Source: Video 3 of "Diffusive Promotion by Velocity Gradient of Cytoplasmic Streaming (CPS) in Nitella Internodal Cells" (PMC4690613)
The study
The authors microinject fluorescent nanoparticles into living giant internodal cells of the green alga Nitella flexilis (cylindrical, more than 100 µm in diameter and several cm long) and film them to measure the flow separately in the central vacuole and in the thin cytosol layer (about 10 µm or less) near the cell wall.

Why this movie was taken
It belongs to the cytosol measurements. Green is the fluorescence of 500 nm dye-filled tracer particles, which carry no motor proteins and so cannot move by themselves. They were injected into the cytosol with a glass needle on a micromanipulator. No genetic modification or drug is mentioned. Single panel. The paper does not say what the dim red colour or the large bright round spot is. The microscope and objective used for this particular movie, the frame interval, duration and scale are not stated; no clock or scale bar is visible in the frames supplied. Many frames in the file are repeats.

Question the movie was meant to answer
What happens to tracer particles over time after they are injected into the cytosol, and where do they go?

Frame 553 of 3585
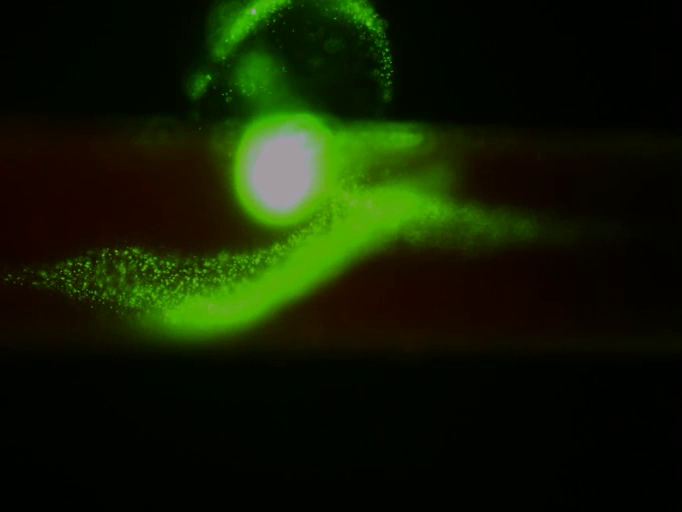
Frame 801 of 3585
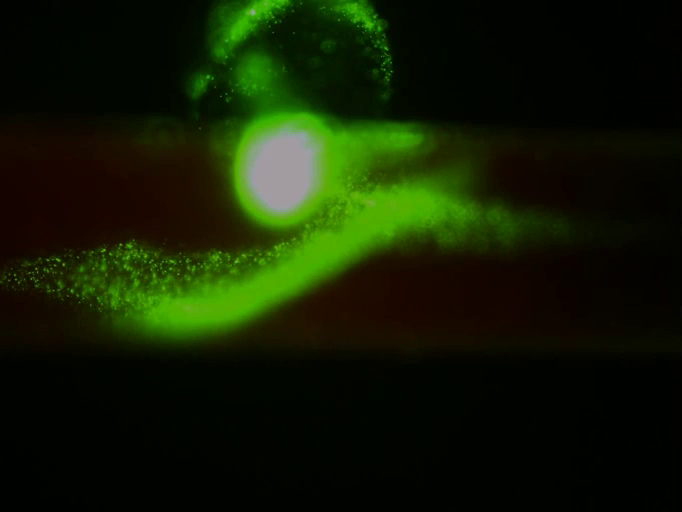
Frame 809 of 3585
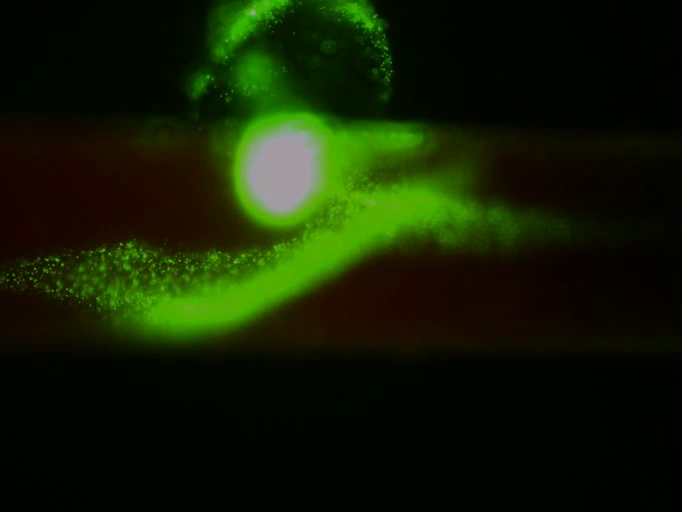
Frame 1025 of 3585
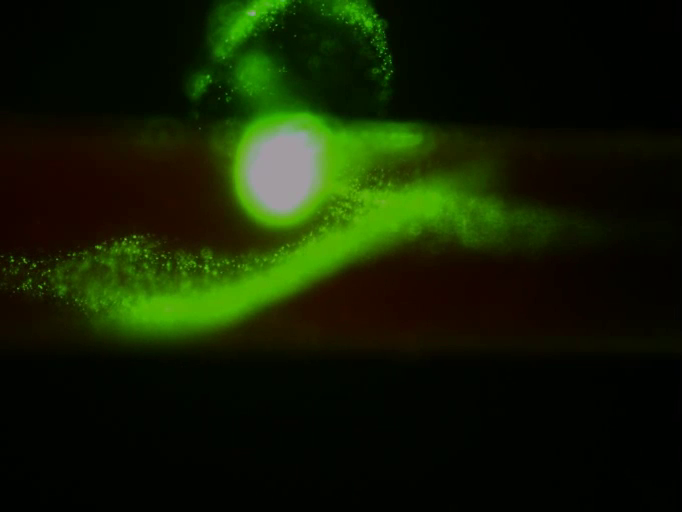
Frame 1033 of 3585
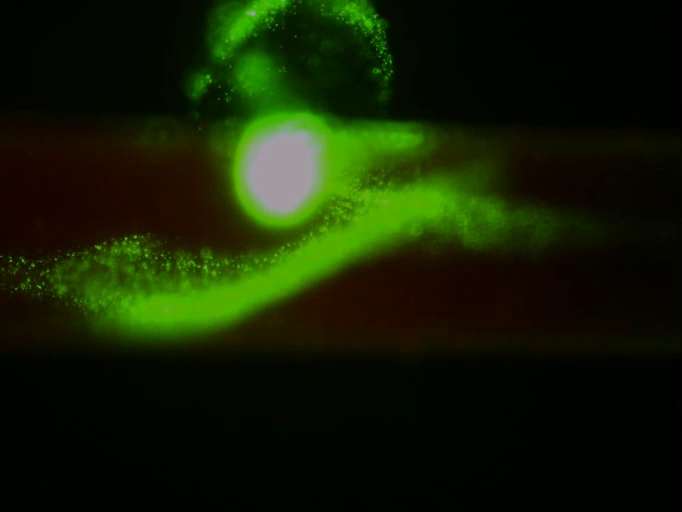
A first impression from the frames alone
Tracers cross the streams in a turning pattern, possibly a slow eddy at the neutral line. Seen: from about frame 410 to 922 a hump on the swarm's midline-facing edge keeps nearly the same axial place but rises toward the midline. By about frame 1229 it has risen by roughly a tenth of the cell width, and it is then carried toward the opposite arm. Over the same period sharp tracers on the neck side of the hump move away from the midline, opening a notch, while the lower arm keeps moving the other way. Established: parallel shear between two streams moves particles along the axis and produces no cross-stream motion, and 500 nm tracers should diffuse little as an organised group. Inference: rise on one side, return along the top, descent on the other side and opposite flow below match a slow recirculating eddy. It may have formed where the streams pass the puncture. The notes treat this mainly as one-dimensional shear with a shifting neutral line. An eddy could also explain the apparent shift, and would mean cytosol can be trapped and mixed locally at the neutral line.

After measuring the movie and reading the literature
Tracers turn across opposing streams beside the injection
In one injected giant algal cell, passive beads at the border between two opposite streams did not only slide along the cell: some rose across the border and went back with the other stream, and for part of the time beads nearer the bright injection spot moved across in the opposite direction.

What could not be shown comes first. A closed eddy would need beads that go round: 1 of 1,058 usable tracks reversed twice, and no bead made the return turn in the reported window under any of three linkings. The cause would need an untouched cell and bead depth, which do not exist here. This is one cell.

In a Nitella internode two bands of cytoplasm stream in opposite directions. Parallel shear between them should carry passive beads only along the streams. Yet the swarm's edge at x=140 rises 22 px, about a tenth of the cell width, between frames 313 and 1129 while its crest stays in place; the crest is then carried rightward. This is not beads coming into focus: 19-28 tracked beads per window move toward the midline at 1.2-2.3 px per 100 frames up to frame 1250, and 17 of 18 left-to-right turns happen while rising (13 of 14 with strict linking, 19 of 20 backward in time). Objects fixed outside the cell shift by about 1 px or less.

Nearer the injection spot beads sink. Rise and descent occur together in only 5 of 18 windows, in two episodes, frames 801-1400 and 3001-3400. Rotation exceeds strain strongly in frames 700-1434 and after 3050, but nearly vanishes in 1434-2000. Early on there is rise without clear descent. The separate site for right-to-left turns (10 turns, p=0.00017) repeats backward in time but shrinks to 2 turns under strict linking (p=0.27).

The boundary between the streams also moves. In the frame 1001-1401 windows it shifts away from the midline about as fast as the beads rise, so much of the reversal is a moving border meeting rising beads. Nor is the motion strictly confined to the left of the spot: beads at far left rise in one window and beads to its right in the late episode. Diffusion, about 3 px in 600 frames, can help single beads cross.

That the spot obstructs flow is therefore a guess from its position, about even odds. A steady helical flow fits worse, since the motion changes sign within about 100 px and comes and goes.

The paper reports none of this. The kind of event is known: near light-damaged patches of Chara, flow is occasionally deviated across the neutral line, leaving U-turns (PMC12086157). What is left is a bead-by-bead record after a puncture. It is a caution for tracer injection near a stream border, not evidence about normal mixing.

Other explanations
1. Moving boundary between the streams, as their relative strength changes after puncture. For: it shifts as fast as the beads rise in f1001-1401. Against as sole cause: real vertical motion of opposite sign at two sites in 5 of 18 windows, and a 22 px edge rise. Very likely contributes (0.7); alone 0.2.
2. Pure axial shear plus depth or focus effects. Against: single beads rise and reverse while keeping contrast. 0.05 alone; widefield depth is unresolved, so some opposed tracks may lie at different depths.
3. Tilted neutral line or steady helical secondary circulation. Against: would give one sign over this short stretch, and should not come and go. 0.08.
4. Brownian crossing of a thin slow layer. Short-lag y MSD is near linear (0.10, 0.21, 0.40, 0.72 px2 at 6-48 frames), about 3 px rms in 600 frames: can help single beads cross, not move 19-28 beads together. 0.1 alone.
5. Outflow or pressure relaxation from the puncture. Not excluded, not tested. 0.1.
6. Stage drift, refocus, compression. Fixed objects move about 1 px; keyframe jumps every 120 frames do not explain tracks hundreds of frames long. Below 0.03.
7. Linking errors. Left-to-right turns survive three linkings; right-to-left turns do not survive the strict one.

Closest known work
PMC12086157 (passages opened), Chara light-damage windows: inside windows or in their direct vicinity passive endoplasmic flow was occasionally deviated across the neutral line, leading to U-shaped actin regeneration and U-turns. Same: local injury and flow turning across the neutral line. Left as new: needle puncture instead of light damage, single passive beads followed through the turn, and an intermittent opposite-sign branch, in one Nitella cell.
PMC4590424 (passages opened): neutral lines and a weak secondary vacuolar circulation from helical bands. Same: cross-stream flow between neutral lines. Differs: steady, cell-wide, no obstacle.
PMC4958633 (passages opened): indifferent zone between streams; no eddies in those passages.
PMC8211606 (passages opened): labelled compartments gather at laser wounds; no flow turning in those passages.
PMC3761564: seen only as a citation, not opened.

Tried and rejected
Block correlation is unreliable in the saturated neck; the case rests on single tracks. Rim tracks of the bright spot were excluded. The red channel did not show a chloroplast-free line, because green bleeds in. Bright-field search for flow bending round the needle in S1/S2 gave vertical shifts of zero nearly everywhere at 1-px resolution: too coarse to count as a negative. Boundary heights fitted before about f1001 (x 90-160) and f1201 (x 180-250) are extrapolated and were discarded. The far right (x 480-600) had too few beads to test in 16 of 18 windows. The first drift script failed and was redone. Track 392 nearly loops over about 1,900 frames but was not counted as a loop. No real speeds: frame interval and scale are not stated.

